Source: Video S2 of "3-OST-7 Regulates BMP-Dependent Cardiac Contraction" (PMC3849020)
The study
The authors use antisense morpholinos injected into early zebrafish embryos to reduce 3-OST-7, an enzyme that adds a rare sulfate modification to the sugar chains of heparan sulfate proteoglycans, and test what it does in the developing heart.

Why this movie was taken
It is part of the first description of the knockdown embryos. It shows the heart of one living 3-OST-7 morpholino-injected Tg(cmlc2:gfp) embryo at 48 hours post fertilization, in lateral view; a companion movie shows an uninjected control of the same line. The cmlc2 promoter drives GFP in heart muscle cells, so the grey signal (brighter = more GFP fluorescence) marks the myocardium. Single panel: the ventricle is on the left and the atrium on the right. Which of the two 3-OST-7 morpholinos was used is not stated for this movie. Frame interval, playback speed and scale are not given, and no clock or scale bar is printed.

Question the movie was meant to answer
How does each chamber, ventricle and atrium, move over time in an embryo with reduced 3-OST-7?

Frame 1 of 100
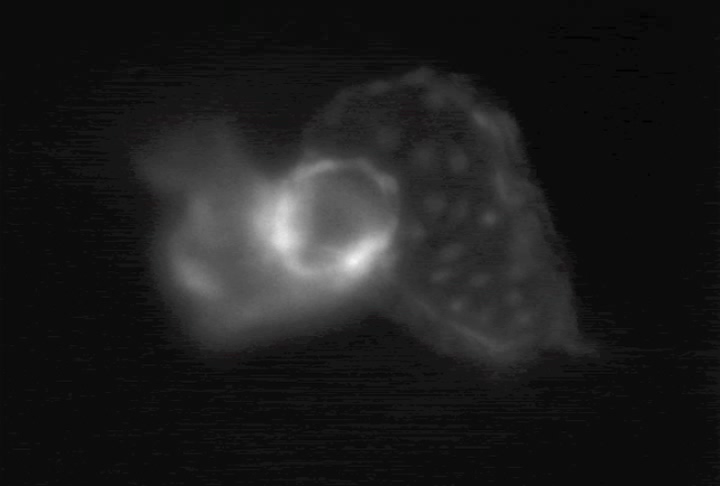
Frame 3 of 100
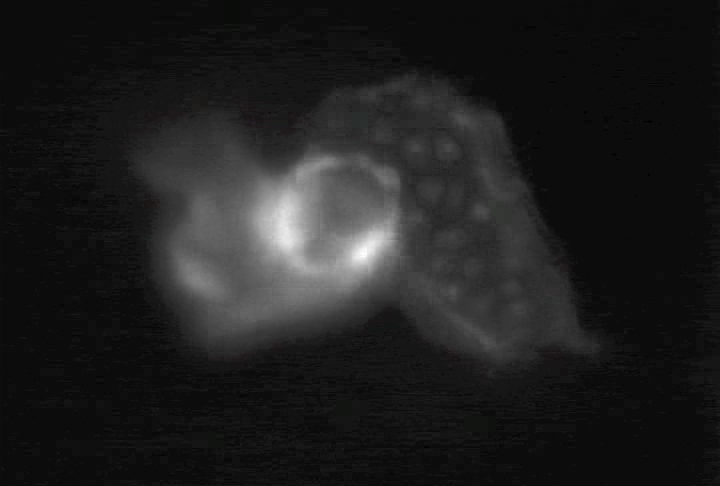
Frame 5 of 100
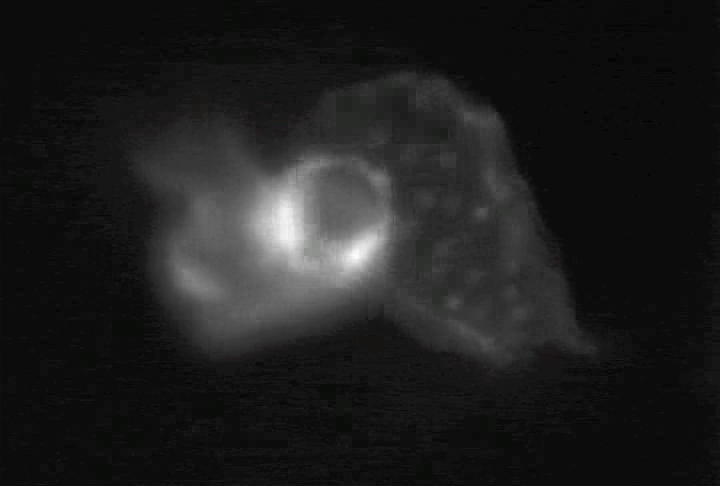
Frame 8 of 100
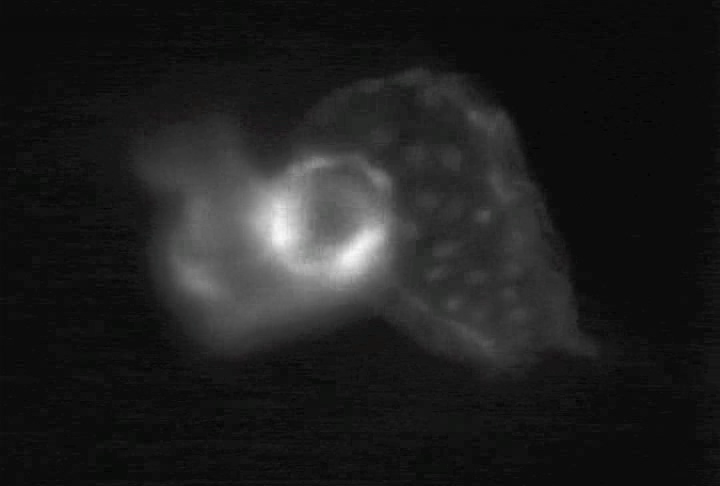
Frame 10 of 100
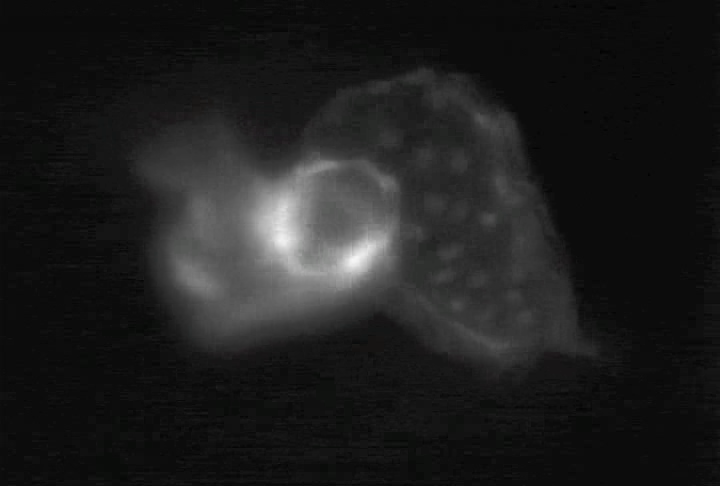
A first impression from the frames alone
The ventricle makes no visible stroke through 12 regular atrial beats. Seen: the atrial roof and outer wall draw in at about frames 4, 12, 21, 30, 38, 47, 56, 64, 73, 82, 90 and 99. The ventricle's outer wall and bright patch only rock slightly and phase-locked, although the muscle expresses cmlc2:GFP. Known: excitation normally crosses the canal and the ventricle contracts within the same cycle. Inference: because it fails in every cycle, occasional conduction block is unlikely. Either the ventricle is never excited or it is excited without effective sarcomeres. Muscle identity (cmlc2 on) is separated here from muscle function, and the failure falls on one chamber.

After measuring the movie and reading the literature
Beating atrium, nearly still ventricle: already published
In this one zebrafish embryo the atrium beats about twelve times while the ventricle makes no clear stroke, as the source paper already reports, and the paper's other experiments show still ventricles that are electrically active but lack organised contractile fibres.

What could not be tested comes first: this movie is one embryo with no calcium, voltage or sarcomere record, so it shows motion and not cause.

In it the atrium draws in 12 times, every 8.64 frames, and 0 of 12 beats brings a ventricular stroke of control size. Atrial walls move 8-18 px and ventricular walls about 5-6 px, against 16-43 px for the ventricle of the single control. The ventricular outline changes about 5% per beat against 29-31%.

Several measurements speak against complete stillness. The 5% signal is periodic, and by flow the ventricle is smallest about 5 frames after the atrial stroke, when systole would be expected. Recoil after passive filling would look the same. Added shrinkage of 4-8% was not separable from the rocking, while 16% was. So 'no effective stroke' is shown and 'no shortening' is not. My comparison of the atria in the two movies failed: the control curve has the wrong phase, so I cannot confirm that the morphant atrium beats normally.

The reader left open whether the ventricle is unexcited or excited without working sarcomeres. In the one intact calcium morphant, 3 of 3 ventricular waves follow the atrium at the same period. The paper adds ventricular action potentials and calcium, disordered myosin and actin, reduced troponin, tropomyosin and myofibrils, and tpm4 rescue. For morphants as a group, excited without effective sarcomeres is well supported; for this embryo it is inferred. The one-chamber claim is limited to motion, as the atrium in Fig 3 also appears to lose troponin and tropomyosin stain and ejects somewhat less.

Evidence against intact conduction also exists. The morphant explant has 12 atrial and 9 ventricular waves, but the control explant drifts too, 11 and 12. One of four recorded morphant ventricles was very slow. Explants thus support excitability only.

None of the main finding is new. The legend says 'impaired ventricular contraction', the text describes it, and Figs 1 and 3L plot it. One-chamber failure from chamber myosins and no heartbeat from troponin T loss were also known. Figs 4, 6, 7, S1, S3 and S5-S8 were not opened. Interest is low.

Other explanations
(1) Ventricle never excited (AV block) in this embryo: about 5%. Against: 3 of 3 ventricular waves coupled in S8, ventricular action potentials. For: explant S6 has 12 atrial and 9 ventricular waves (12.95 and about 18.2 frames, switch at the canal), and one slow ventricle in Table S1. Control explant S5 also drifts, 11 against 12 peaks, so explants show excitability and not intact conduction. (2) Weak real systole rather than silence: about 35%, a degree of the best explanation and not exclusive of it. For: 5% periodic signal, minimum near the expected phase, detection limit, Fig 3L. Against: none of these separates shortening from recoil after filling. (3) Blur or projection hides a stroke: about 5%. For: the ventricle is out of focus. Against: the same type of view shows it in S1. (4) Morpholino off-target or delay effect: about 20%, a question about the gene and not about the motion; not decidable here. For: morpholino only, about half affected. Against: two morpholinos, rescue p=0.039 and 0.0036, other 3-OST morpholinos normal; the cmlc2 transgene did not rescue (p=0.44).

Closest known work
Nearest: PMC3849020 (source, opened): same finding and mechanism; nothing in the main finding is left as new. PMC7912383 (review, opened): vmhc and amhc are required for contractility of their respective chambers. Same: one-chamber failure through a sarcomere protein; differs: myosin genes, not a sulfation enzyme. PMC406391 (opened): silent heart (tnnt2) has no heartbeat. Same: sarcomere cause; differs: no heartbeat at all. PMC1802756 not in the open collection. PMC10801847 seen in search only.

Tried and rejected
Withdrawn: equal atrial outline change in S2 and S1, because the S1 curve has the wrong phase. Discarded: area above the lowest threshold (haze); flow over the atrial roof (large residual, -40% divergence); S1 ventricle at level 60 (leaked, 78%); flipping-pixel counts in S5 and S6 (mix calcium and motion). gCaMP false colour used for timing only. The S7 ventricular trace is noisy (57.1 and 58.8 frames) and carries no weight.

